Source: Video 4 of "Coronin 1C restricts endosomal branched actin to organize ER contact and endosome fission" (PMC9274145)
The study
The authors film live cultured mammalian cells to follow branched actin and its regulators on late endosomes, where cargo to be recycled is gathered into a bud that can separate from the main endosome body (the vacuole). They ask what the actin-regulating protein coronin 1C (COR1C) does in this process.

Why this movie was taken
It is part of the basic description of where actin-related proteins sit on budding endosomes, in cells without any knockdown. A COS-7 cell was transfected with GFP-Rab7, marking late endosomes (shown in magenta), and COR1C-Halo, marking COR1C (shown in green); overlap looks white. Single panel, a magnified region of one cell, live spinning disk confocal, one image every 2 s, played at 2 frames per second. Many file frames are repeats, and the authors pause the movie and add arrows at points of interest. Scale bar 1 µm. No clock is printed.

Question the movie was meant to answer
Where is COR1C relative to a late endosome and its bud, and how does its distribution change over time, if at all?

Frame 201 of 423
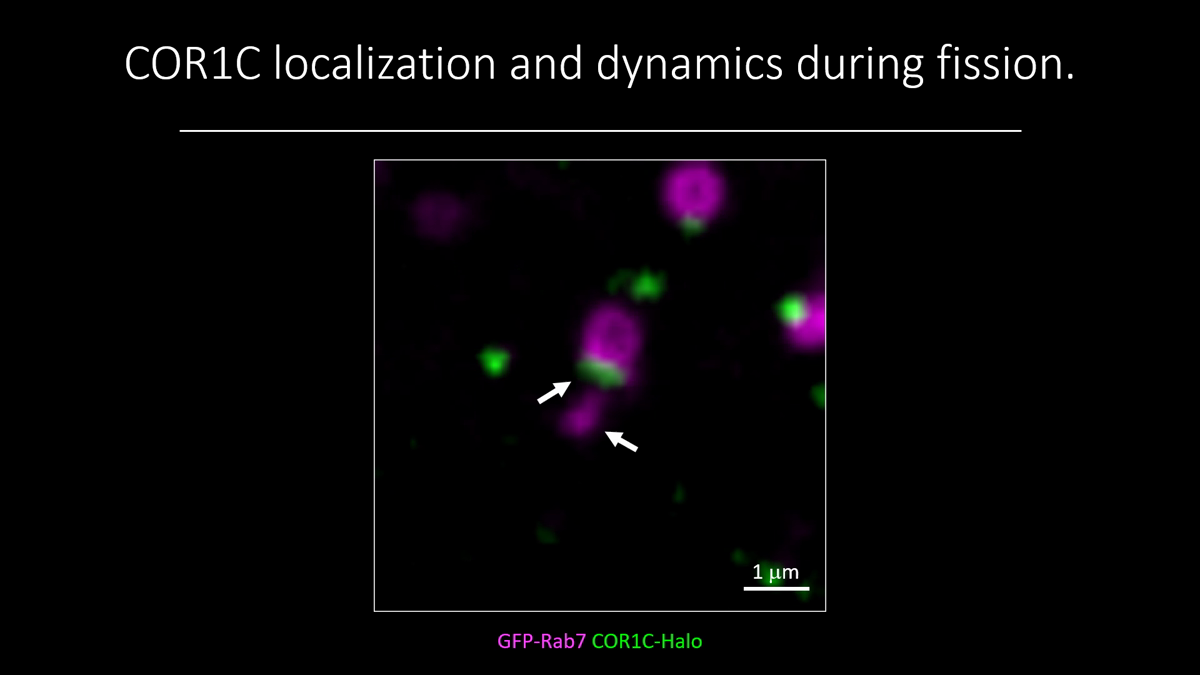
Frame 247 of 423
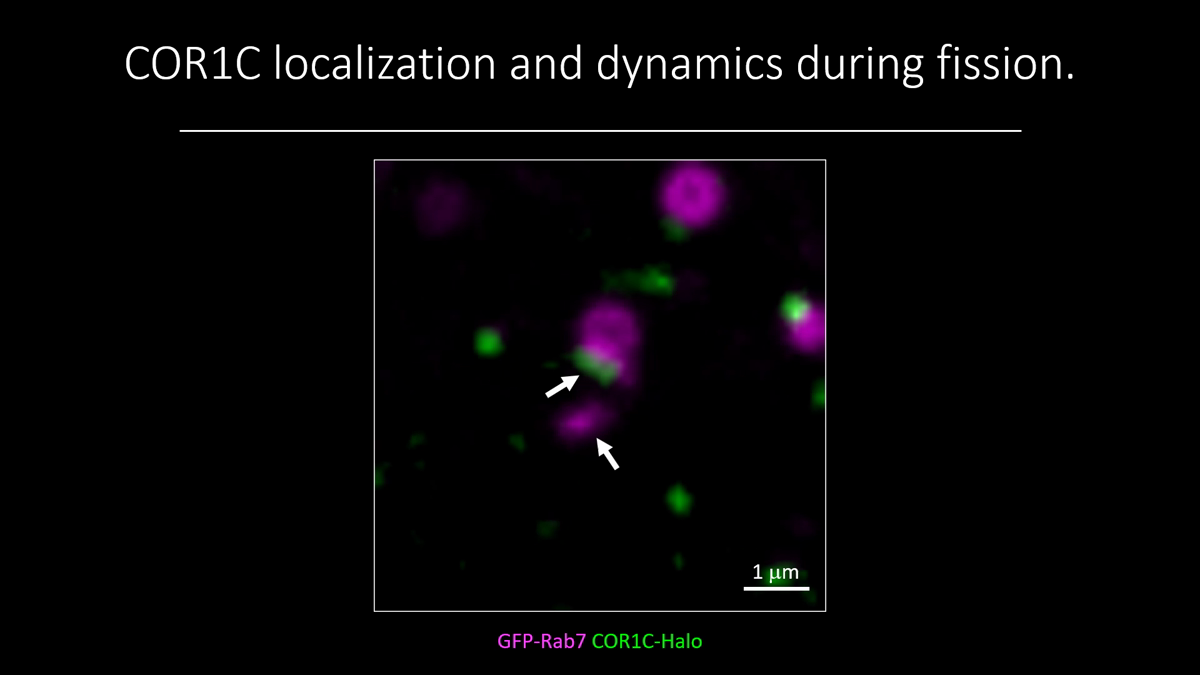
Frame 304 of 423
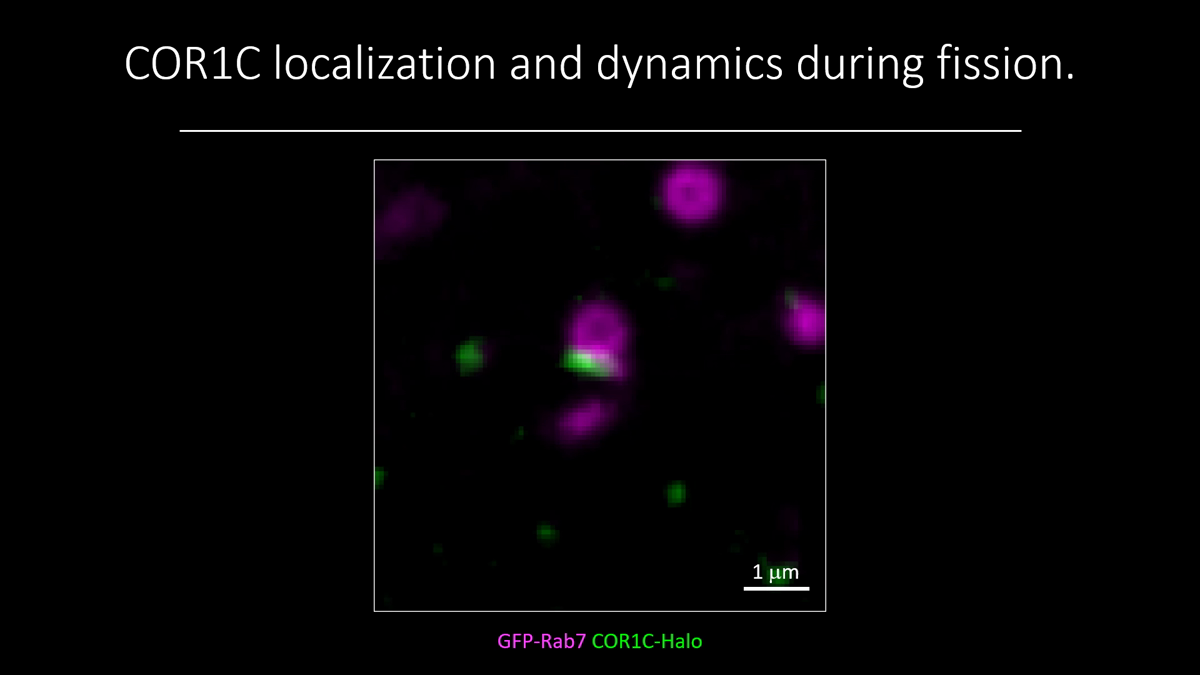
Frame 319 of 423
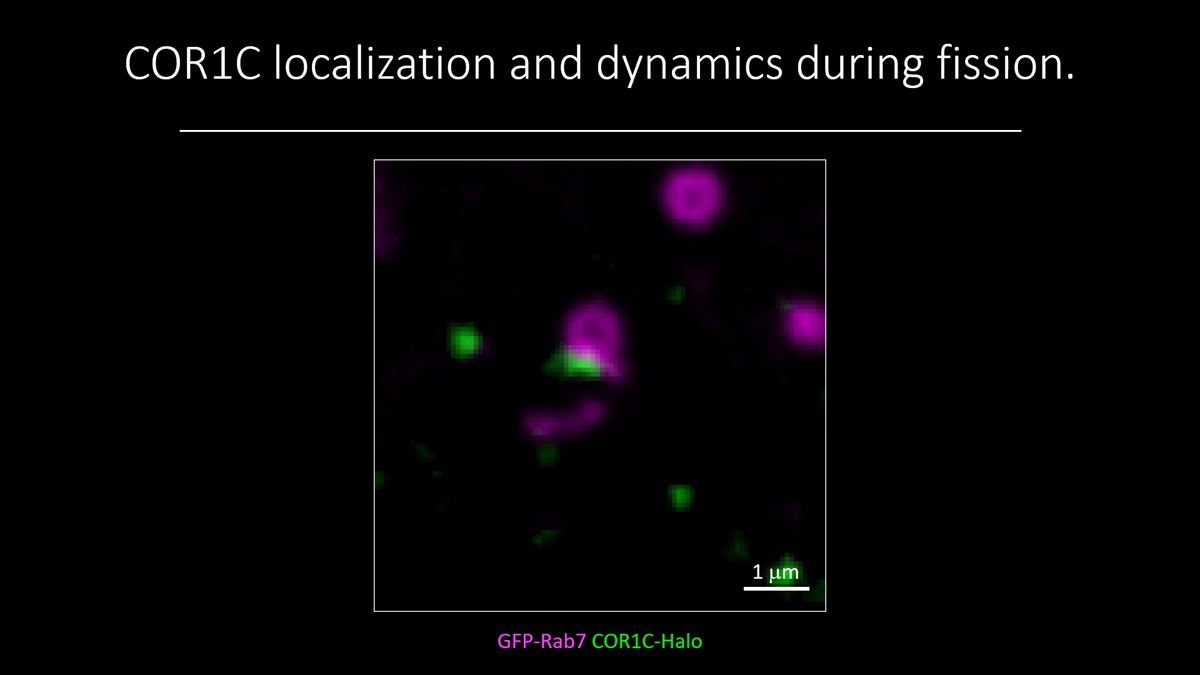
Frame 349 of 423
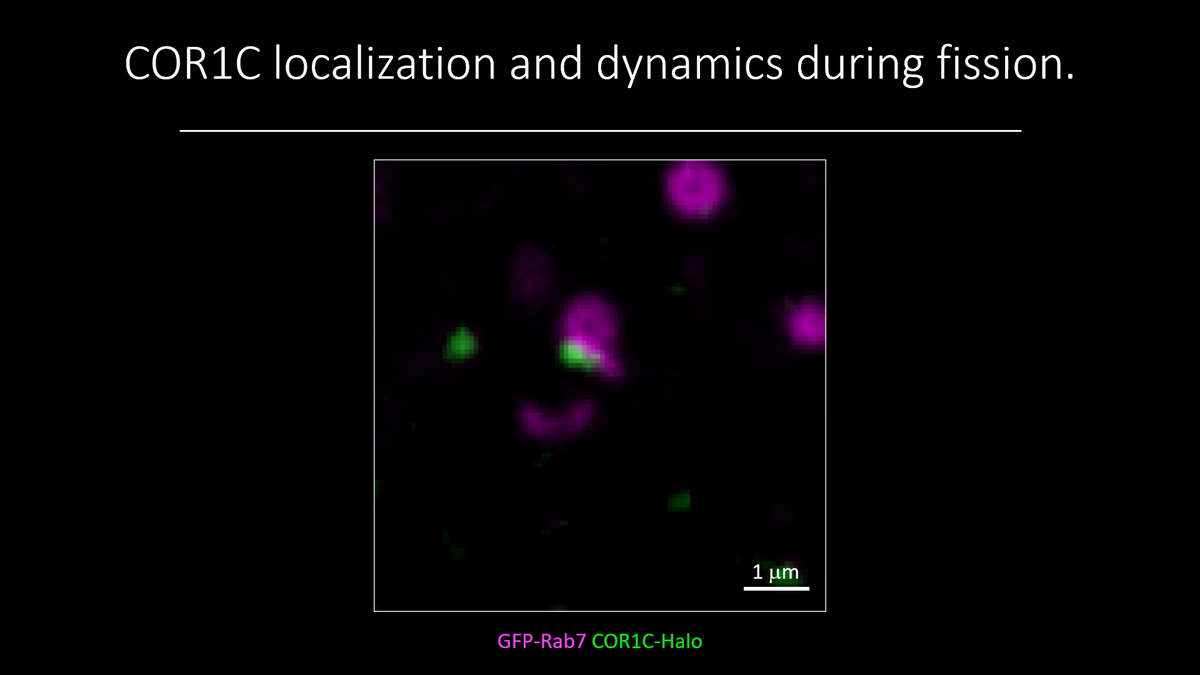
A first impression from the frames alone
The vacuole's Rab7 shoulder grows after the apparent cut and lies on the wrong side for a simple stump. Seen: at frame 137 the Rab7 link to the bud runs down one side of the COR1C patch. The shoulder appears on the other side, faint at frames 201-247, and becomes a longer, pointed projection by frames 334-370 before blunting at 379. Inference: a fission stump should relax from the moment of the cut, so growth over about 10 s is unexpected. It could be a second bud starting at the same actin patch and then aborting, a membrane pulled out by an ER contact or motor, or the true neck, which was hidden until then. Established: branched actin patches on endosomes can support repeated tubulation. Rotation of the vacuole bringing the projection into focus is the main ordinary alternative.

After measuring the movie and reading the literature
Cut endosome's neck lengthens briefly, then collapses
In one filmed event, a membrane point left on an endosome after its bud came off lengthened unevenly over about fourteen seconds and then shrank; it is most likely the old neck seen from a new angle, but why it lengthened was not tested.

What could not be tested comes first: there is no z-stack, no ER or bud marker, and my run to measure drift and the tip directly crashed. The cause of what follows is therefore inferred.

A late endosome loses a Rab7-positive bud while a coronin 1C patch stays on the main body (vacuole). The first reader saw a Rab7 shoulder on the vacuole grow after the cut, on the wrong side to be the neck stump.

The growth is seen. With repeated frames removed, the shoulder is 13.5 px at frame 209, 20 at 268, 12.5 at 297, 27 at 371, then 16 and 8.5. Summed Rab7 rises and falls with it from frame 297 on, while the vacuole keeps its brightness. Noise and gross defocus are poor explanations, but the growth is uneven: it dips at 297, and frame 268 is not surpassed until about 356.

The 'wrong side' argument is weak. At frame 150 the bud link is left of the patch. By frames 209-268 its weakest point has moved beneath and to the right of the patch, toward the shoulder. The link is clear at 209, modestly above blur at 268 and not separable from blur later. I read the shoulder as the true neck seen after a relative turn, one of the reader's own alternatives. Tilt of a fixed projection remains possible.

Why it lengthens is open. Arithmetic on a check, with an assumed body radius, suggests that the tip lags while the vacuole moves away, as a held or dragged neck would. Video 2 gives mixed evidence: its ARP3-filled stump trails a moving vacuole, grows from 17.5 to 25.5 px and falls to 11.5, but its tip travels most of the way with the vacuole and its channel is near saturation. In Video 3 the vacuole looks round soon after the cut, with 3.5-5 px left at frames 398-444. So lengthening occurs in 2 of 3 events measured, too few to generalise. An aborted second bud is less likely: the shoulder sits beside the patch, no bud marker is present, and COR1C's fall does not match the collapse in time. A possible pair of successive buds in Video 3 keeps it alive.

The source paper shows this event in Fig 1J and reports that COR1C stays at the neck, but its panels stop before the main growth. The nearest outside paper opened describes collapse of uncut tubules (PMC5412567). What is left as new is small: a retained neck that can lengthen and collapse after fission.

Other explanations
1. Rotation or tilt bringing a fixed projection into plane: about 25%. For: link and patch angles change abruptly at 18-22 s, and the best explanation itself needs some turning. Against: length rises from 24 to 34 s while the patch angle stays within about 115-132 deg and body brightness is stable, though neither excludes tilt. Needs a z-stack.
2. Second bud starting at the retained patch and aborting: about 15%. For: COR1C stays next to the shoulder; in Video 3 a Rab7 bud at frame 116 is not clear at 131 and one is present at 146-176 beside an actin patch, which may be sequential budding or a focus change (1 vacuole). Against: the shoulder lies beside the patch; no bud marker. COR1C loss does not time the collapse well: its area outside Rab7 overlap is already down to 74 at 34 s, when the shoulder is longest, and was also low (120, 83) at 16-18 s. Total COR1C was not measured.
3. Display, noise or codec artefact: about 5%. Against: three contour levels and a summed signal agree.

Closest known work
PMC9274145 (source, opened in passages and figures): same event; neck and COR1C retained on the vacuole. It does not follow neck length afterwards.
PMC5412567 (opened in passages): the nearest outside paper. Live SNX1 tubules either break at the base, break elsewhere, or collapse into the endosome; over 80% of tubules in areas of resolvable ER broke where they crossed an ER tubule. Same: collapse and ER-linked breaking. Differs: collapse is of unbroken tubules, not a stump after a cut.
PMC3380866 (not opened, abstract opening only) and PMC11245118 (not opened, abstract only): actin on endosomes or at ER contacts; nothing seen there on stumps.
Left as new: only the uneven lengthening and collapse of a stump after fission, in 2 of 3 events.

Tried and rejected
Paused frames: 247-288 are one image and 289-303 another, so only distinct images were used. Delayed fission through a thin thread: rejected as unproven, since the link does not beat blur after 22 s and is below it at 30-34 s. COR1C loss as the trigger of collapse: rejected, its timing does not match. First tracking of Videos 2 and 3 lost the vacuoles and was discarded; a check is used for Video 2, but for Video 3 its values at frames 290-382 are invalid (wrong circle), leaving the eye and frames 398-444. The drift and tip-track run crashed and was not repeated.

